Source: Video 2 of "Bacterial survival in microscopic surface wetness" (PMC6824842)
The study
The authors let bacteria grow in liquid medium on the glass bottom of multi-well plates while the water slowly evaporates at constant temperature and moderate to high humidity, as a simplified stand-in for a leaf surface. They then examine the surface wetness at microscopic scale, how cells are arranged on the surface, and cell survival.

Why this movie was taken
It records the final phase of drying, when only a liquid layer a few µm thick remains. The bacteria are Pseudomonas fluorescens (the paper's main strain is A506, a leaf dweller), grown in half-strength M9 medium with glucose. Some cells are solitary, some form surface-attached aggregates, and some form clusters at the liquid-air interface (pellicles). Labels in the frames mark one aggregate and one floating pellicle. Single greyscale panel, 40x objective; the imaging mode is not stated for this movie, and no fluorescent marker is shown. Playback is at real-time speed; no clock is printed. Scale bar 20 µm.

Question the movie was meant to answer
How does the remaining thin liquid layer behave as the surface dries, and does its behaviour differ between areas with and without cells?

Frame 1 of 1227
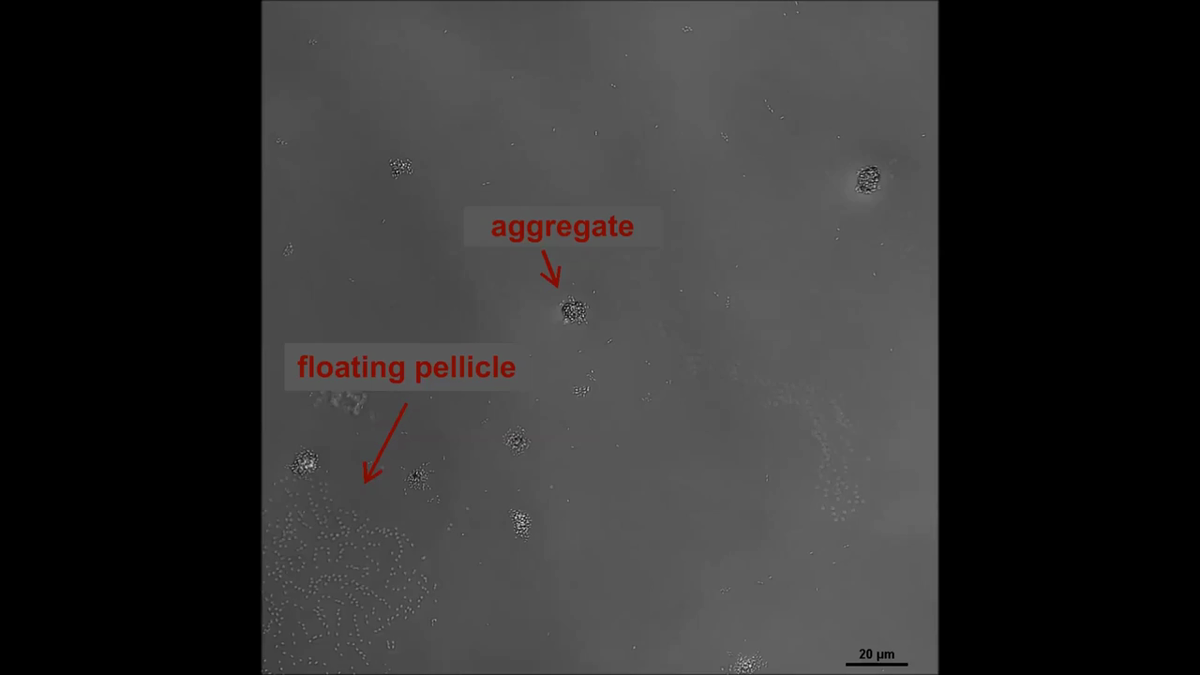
*Pseudomonas fluorescens*, a rod-shaped leaf dweller, is living here in a film of minimal glucose medium a few µm deep, only a few cell diameters, and evaporation is thinning it. The cells occupy three niches. Solitary cells and pairs are scattered over the glass. Attached aggregates, about 10 µm across, hold tens of tightly packed cells, probably daughters that stayed together after division, perhaps glued by secreted matrix. The labelled floating pellicle, and probably the fainter patch across the field, are looser rafts at the liquid-air interface; their evenly spaced cells look softer than the attached ones, consistent with a different focal height.

As water leaves, solutes concentrate and the cells face rising osmotic stress, then desiccation. Wettable bodies rising from a surface can pin liquid around themselves by capillarity, so a large aggregate might keep more water than a lone cell. The movie will test whether the retreating film treats colonized and bare glass differently.

For now the film appears continuous: no drying front or isolated droplets break the even background, and the pellicle still spreads as an open sheet over 50 µm wide. The pale halo beside one isolated aggregate may be liquid already curving up around it, though out-of-focus light could look similar. One frame cannot show whether cells are swimming or alive.

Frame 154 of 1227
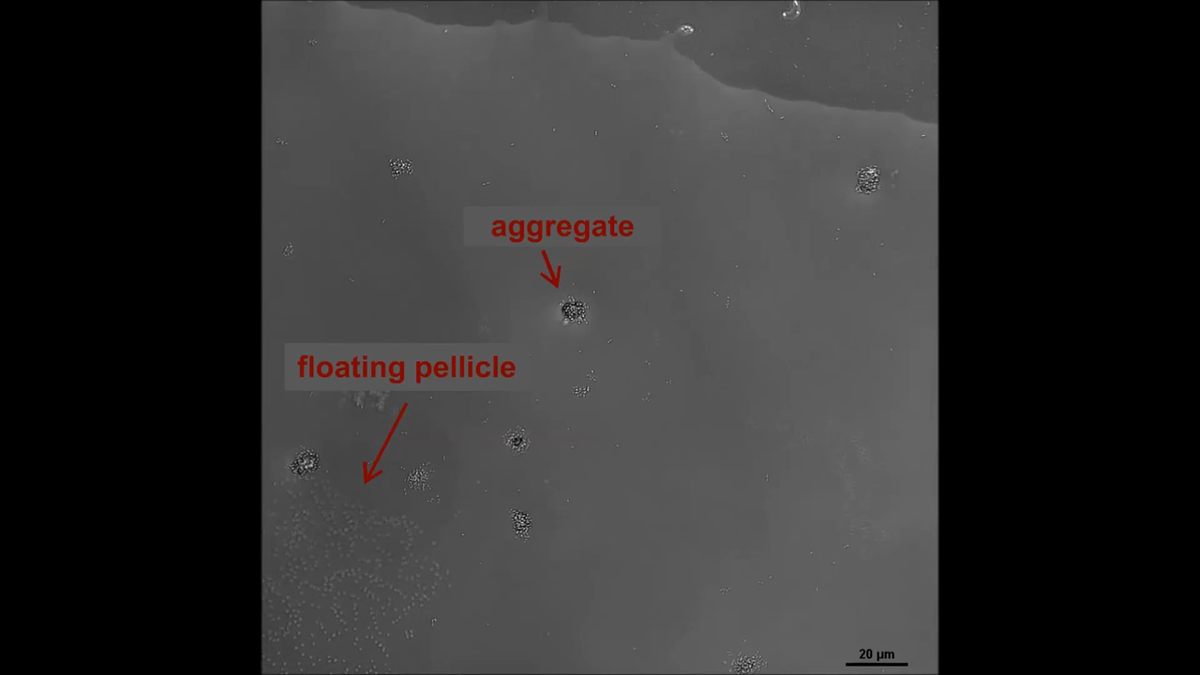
The continuous film has broken down: a receding liquid edge entered from the top of the field midway through this interval and has swept across the upper right, moving tens of µm while the attached bacteria stayed put. At real-time playback that is probably a few seconds, too fast for local evaporation alone, so the thinned film is probably retracting by capillarity.

Bacteria already alter its path. The edge is drawn into a cusp at a small cell cluster, which stays ringed by bright, retained liquid, and another cluster farther behind keeps a curved droplet. Wettable cells probably pin the contact line until the liquid neck snaps. Any water left on the lone cells behind the edge is too little to resolve here.

The floating cells are carried along. The second raft drifts about 15 µm away from the edge and deforms, the pellicle slides about 5 µm the other way, and the clump beside it moves about 7 µm. Both rafts fade while cells on the glass stay equally sharp, so the liquid surface has probably risen out of focus under them as displaced liquid deepens the film. The large aggregates have not yet met the edge.

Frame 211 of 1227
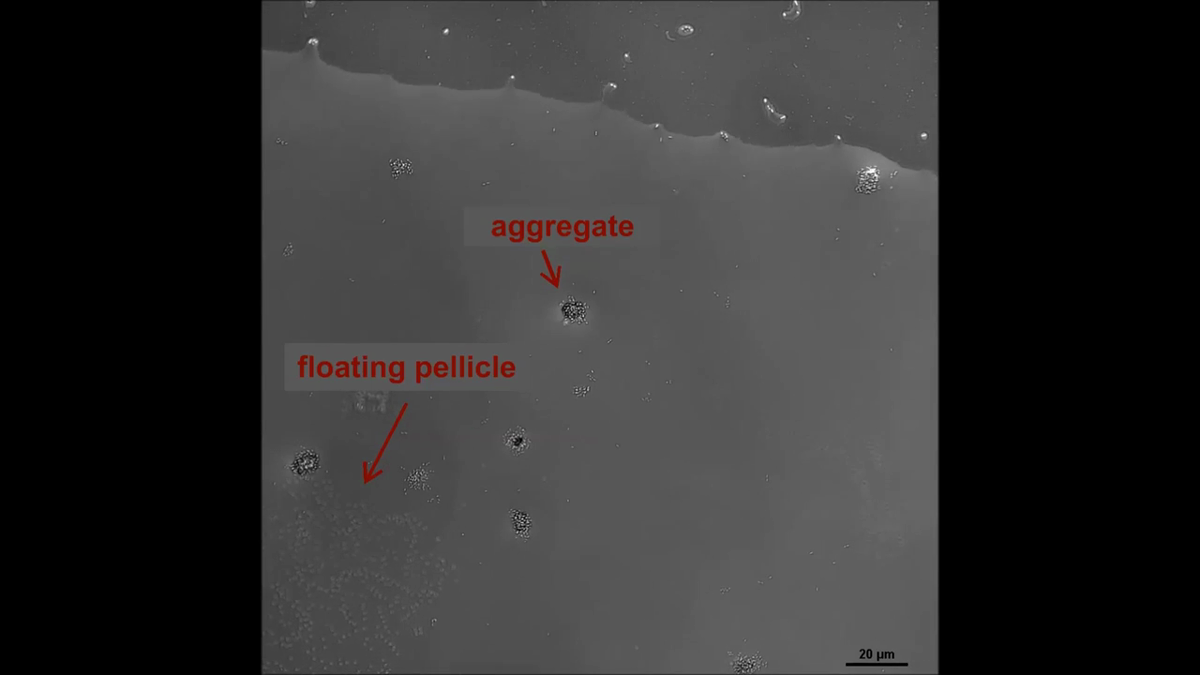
The bacteria are now acting as pinning points that split the retreating film, leaving each attached cell or group in its own microdroplet. A short chain of cells near the upper right snags the liquid edge early in the interval and holds it as a drawn-out neck. The neck then snaps, the edge jumps ahead, and the chain keeps an elongated droplet. Several single cells or pairs also carry bright, rounded caps of liquid behind the edge, so my earlier remark that water on lone cells was too little to resolve was too pessimistic. Fine specks on the newly exposed glass may be cell-free microdroplets or salt residue.

The upper-right aggregate is meeting the edge. Its near side brightens and the film bulges around it, probably because its wettable, raised surface draws up a meniscus. The edge retreats less here, about 10–15 µm against 20–25 µm farther left, though small clusters pinning it nearby probably contribute. The pellicle is still afloat in intact film.

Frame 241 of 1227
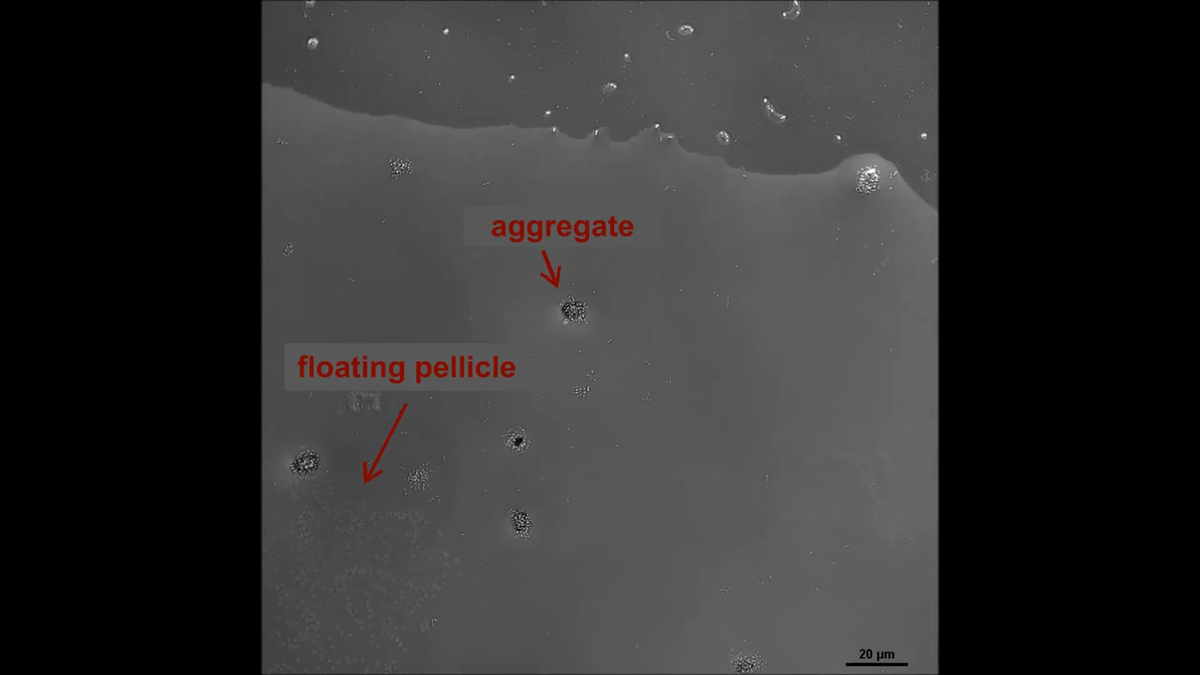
The large upper-right aggregate now holds the retreating film by itself. The liquid edge stays almost fixed at the aggregate's outer side while retreating roughly 10 µm on both flanks, leaving a rounded promontory of medium around the cells. The small cell beside it that I thought might be helping has already lost its liquid neck, so the pinning is mainly the aggregate's. Its cells brighten across the whole cluster, probably because the surface now curves steeply over them.

Small cells and pairs delay the edge only briefly. Two necks farther left snap first, then other cells catch the edge, stretch it into cusps and release it, each left with a bright droplet. A taller, wider body probably supports a larger meniscus that resists detachment longer.

The clump above the pellicle reverses its drift and moves about 2 µm back, while the second raft moves nearly 3 µm the opposite way and attached aggregates stay put. Flow therefore reaches well ahead of the edge and is uneven across the film. The second raft stays faint but continuous, so its cells have not been lost. The pellicle fades further while cells on the glass keep their sharpness, so the liquid surface there is probably still away from the focal plane.

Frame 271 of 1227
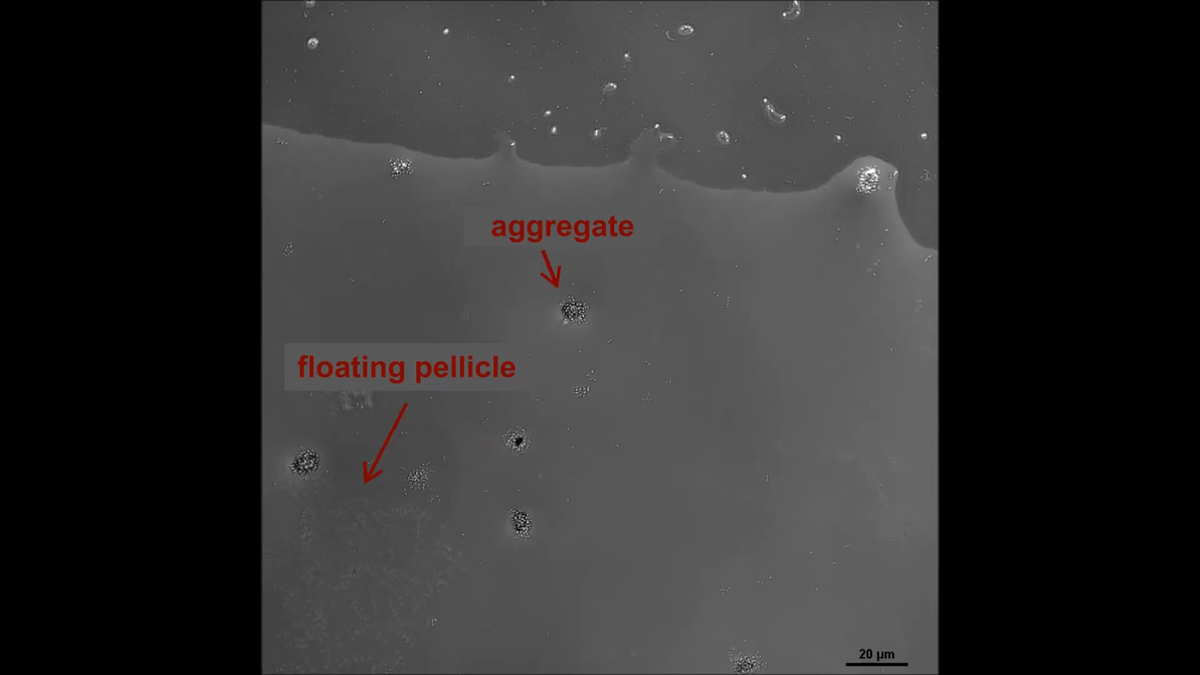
The attached cells are now dividing the edge into pinned points and freely retreating arcs, and the large upper-right aggregate still holds. Its outer margin of medium moves only about 1 µm while the flank beyond it retreats roughly 13 µm and undercuts it. A small cell or pair at the promontory's corner brightens as the edge bends around it, so it probably shares that load.

Two small groups near mid-edge let go early and keep droplets, but the pair just beside them stays joined to the film by a broad neck while the edge on either side falls back about 10 µm. My note that small groups delay the edge only briefly was therefore too general; shape, spacing or invisible secreted matrix may also matter. A lone cell farther left now anchors a similar tongue.

The looser upper-left aggregate begins to brighten while the edge is still about 3 µm away, supporting the idea that the liquid surface already curves over its cells. The clump above the pellicle keeps drifting, about 2–3 µm.

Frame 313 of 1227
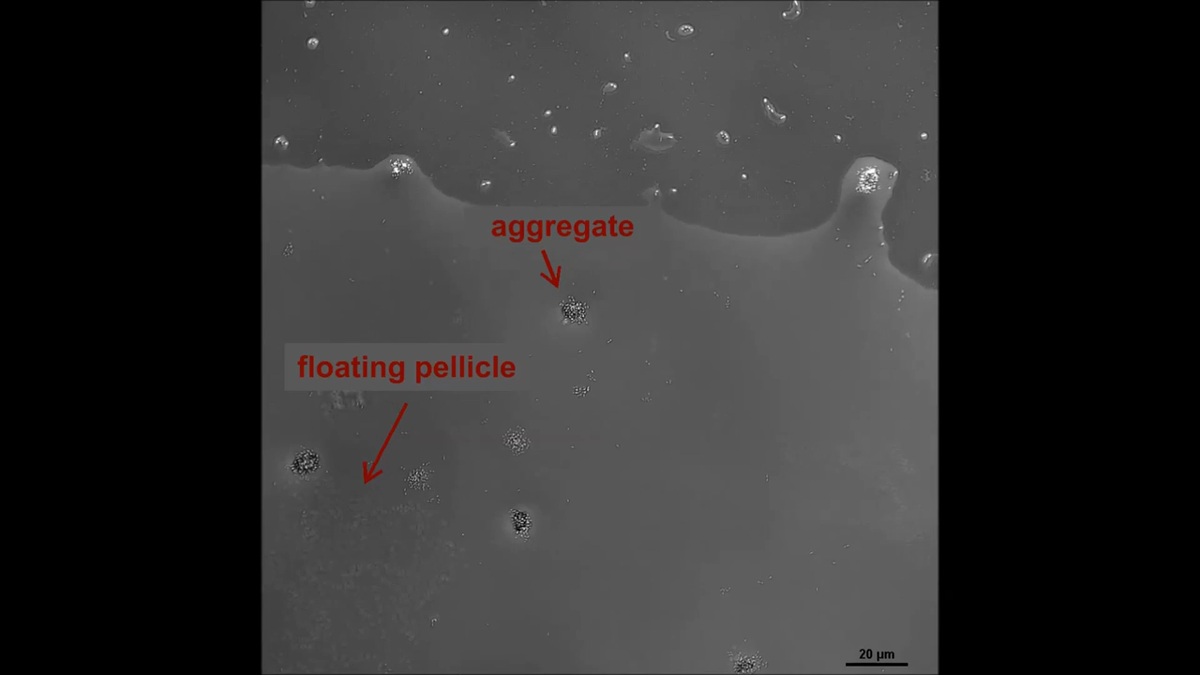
The two large attached aggregates now act as anchors, with film sagging back between them. The upper-left aggregate has joined in: it brightens as the edge reaches it and holds the crest nearly still, while the film falls back about 12 µm on either side. The upper-right aggregate keeps its cap of medium, but its link to the film has narrowed to a neck as both flanks retreat. Surface tension is probably stretching that bridge toward rupture.

Smaller pinners yield in turn. The mid-edge pair lets go early, leaving a flat, irregular puddle about 14 µm across, larger than the droplets on other small groups, so droplet size also depends on how the neck breaks. Several lone cells snag the edge, draw out tongues and keep tiny droplets.

Deep in the wet film, one aggregate's dark core, which had been widening since the first frame, vanishes within three frames while its cells stay put. The overlying liquid surface probably rearranged, perhaps by rewetting of an exposed top or a bubble collapsing. The clump above the pellicle drifts another 2–3 µm.

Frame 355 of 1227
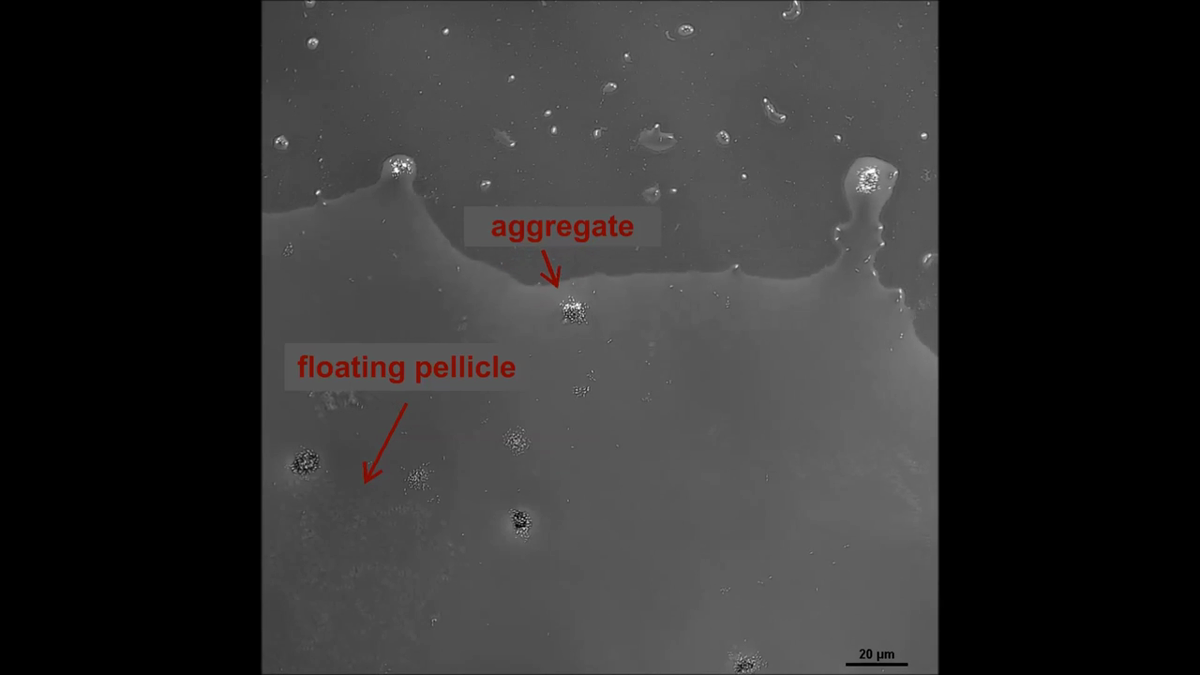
Lone cells now reinforce the liquid bridge behind the upper-right aggregate. As the retreating film uncovers its sides, several single cells or pairs brighten one after another along both margins, and the edge catches on them in scallops. The bridge has lengthened, with a waist of roughly 9 µm, but has not broken despite my expectation of imminent rupture. Those cells probably hold its sides apart and slow capillary pinching. A short chain farther right also snags the edge, while the flank beyond it falls back over 20 µm.

The upper-left aggregate still holds its crest nearly still. The film to its left retreats about 15 µm, and its link narrows into a neck, repeating the sequence seen at the first aggregate. A weaker pinner near mid-edge lets go early and keeps a small droplet.

The labelled aggregate is next. Late in the interval its near-side cells brighten while the edge is still a few µm away, so the meniscus probably tilts over them before contact.

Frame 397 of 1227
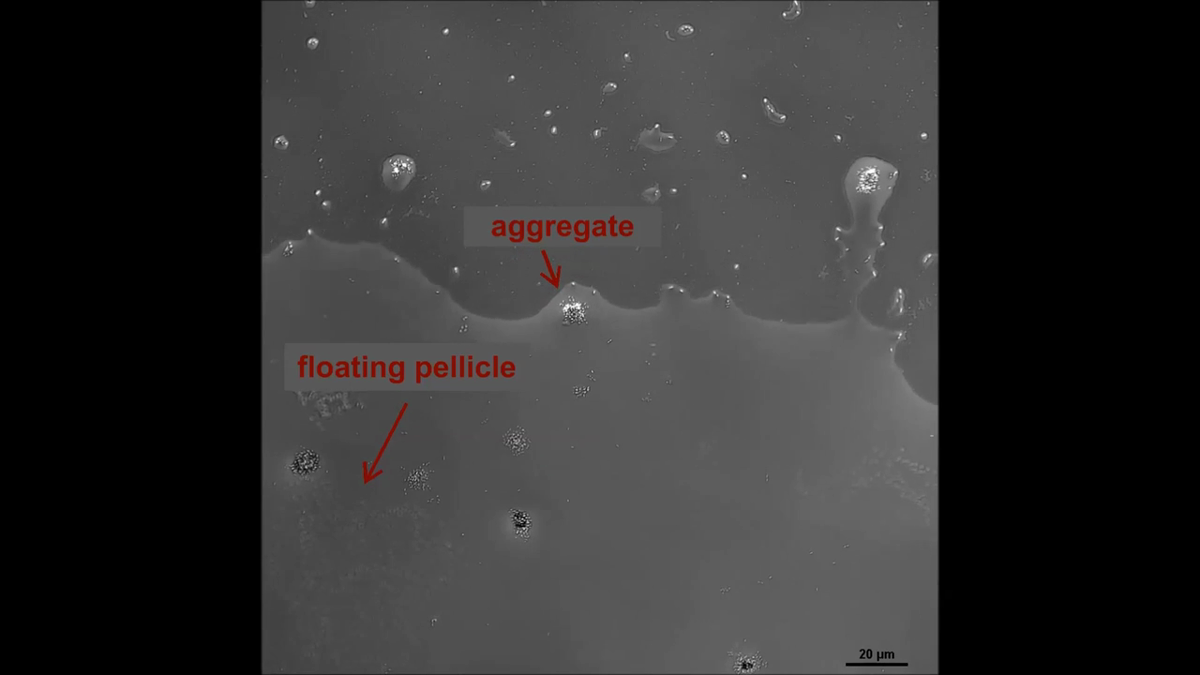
The upper-left aggregate has been cut off from the film and now sits in its own droplet, about 10 µm across. Its neck thins to a thread and snaps about midway through the interval, and a lone cell at the stump then holds the edge briefly before releasing with a far smaller droplet. Water retention so far scales roughly with the size of the cell group.

The bridge behind the upper-right aggregate is pinching where it has no cells along its margins. The earlier waist, between the aggregate and its flanking cells, stays about 9 µm wide, and the stretch between those cells stays several µm wide. A new waist has instead formed beyond them, nearer the film, and thinned to about 2 µm. This supports the idea that those cells prop its sides apart.

The labelled aggregate now anchors a crest while the film falls back about 11 µm on either side. The crest itself is caught on a single cell a few µm outside the aggregate, so outlying cells probably enlarge the patch of liquid it can keep. The clump above the pellicle keeps drifting in intact film.

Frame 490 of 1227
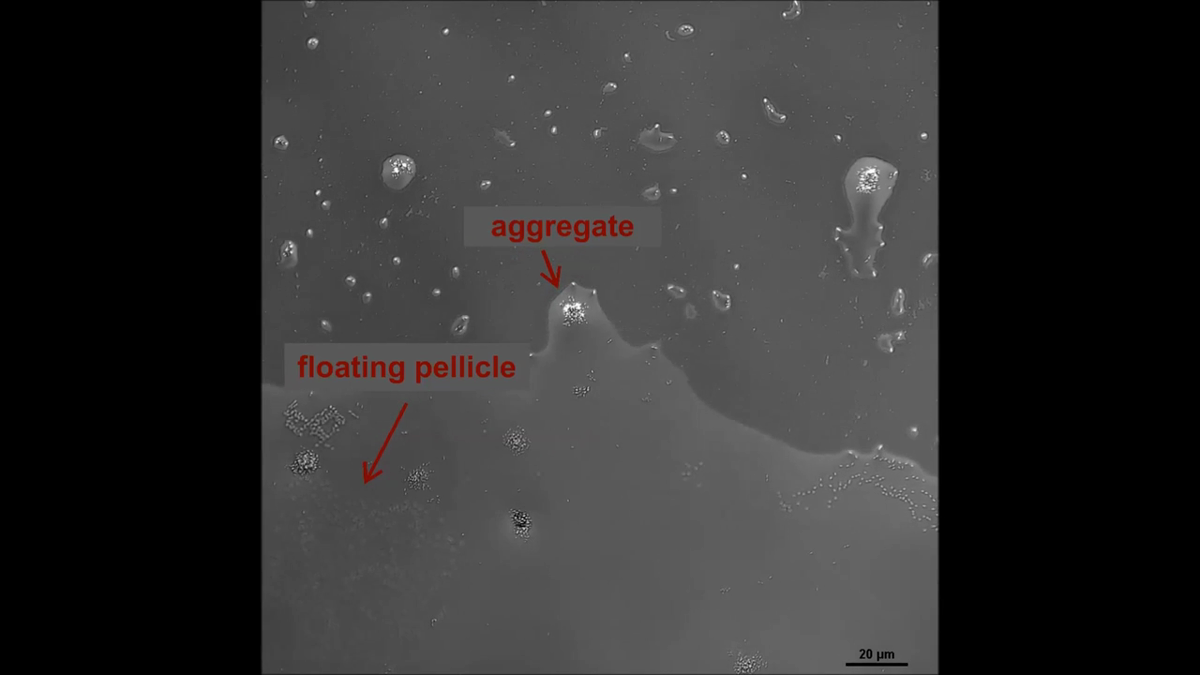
The floating cells appear to be coming down onto the glass as the film thins. The raft at the right sharpens progressively, the cells nearest the edge first, and by the end a few of them brighten and scallop the edge. The clump above the labelled pellicle also sharpens cell by cell while drifting about 7 µm away from the edge. Cells already on the glass keep the same sharpness, so the liquid surface carrying the floaters has probably sunk, which supports my reading of the raft as a pellicle. A faint group in mid-film also sharpens while drifting about 8 µm; a nearby attached pair stays still. The labelled pellicle, farther from the edge, is still faint.

The upper-right aggregate's bridge snaps early at its unsupported end. Its droplet, nearly 40 µm long, includes the flanking cells, so neighbours enlarge the shared water. The labelled aggregate still holds its crest as the edge falls back about 40 µm farther out on both sides. Smaller groups release in turn, keeping droplets, and one broken neck leaves a faint patch without visible cells.

Two more wet-film aggregates lose dark cores, differently. One clears within three frames, like the earlier one; the other brightens gradually as the edge approaches, probably from the tilting meniscus.

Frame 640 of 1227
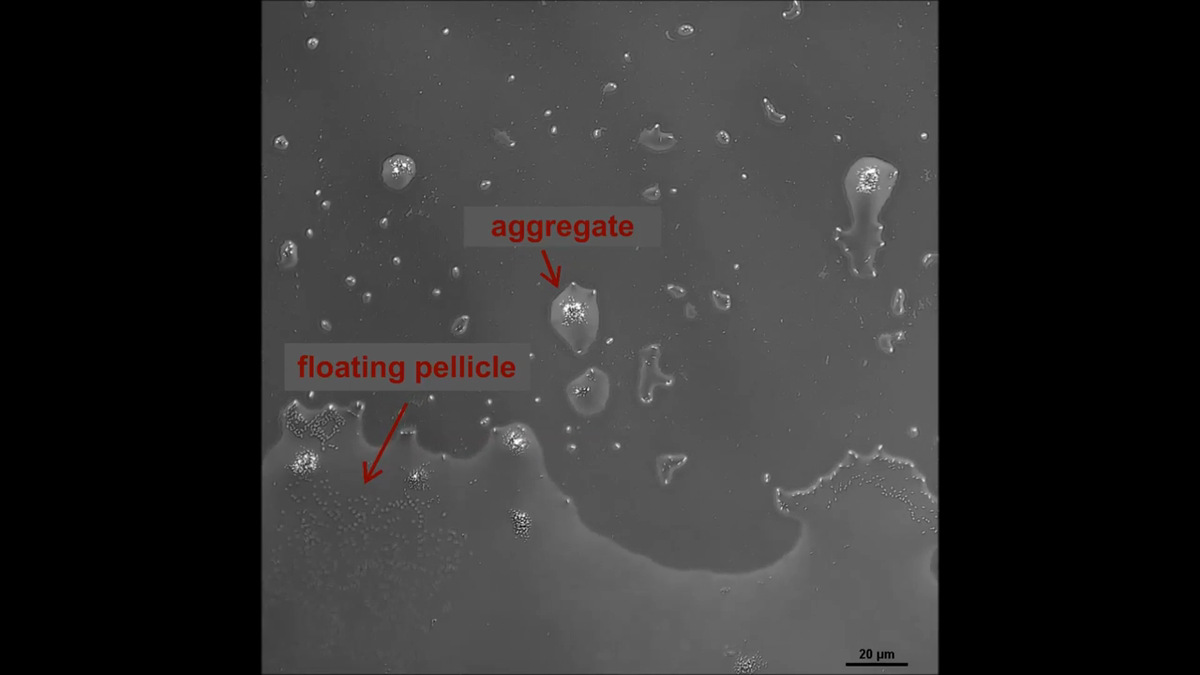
The sinking rafts are now becoming attached pinning lines. At the right-hand raft, the marginal cells brighten in a row and hold the edge in small scallops for about 50 µm, while the cell-poor film beside it falls back about 50 µm and starts to undercut it. A new dry notch at the field margin suggests undercutting from the far side too. The drifting mid-film group moves another 6 µm and stops as the edge reaches it, the nearest cells first, while a trailing cell drifts on for a while; the group then keeps a three-cornered droplet. Landing and capture by the edge are hard to separate here. The clump above the labelled pellicle has already stopped drifting and holds a crest. The pellicle's own cells sharpen progressively, nearest the edge first, so they are probably descending too.

The labelled aggregate's bridge thins gradually, then splits quickly into separate pools. The aggregate keeps a droplet about 15 by 22 µm, bounded partly by outlying cells, as I suspected. The small cluster behind it keeps one nearly as wide, again showing that cluster size alone does not set droplet size.

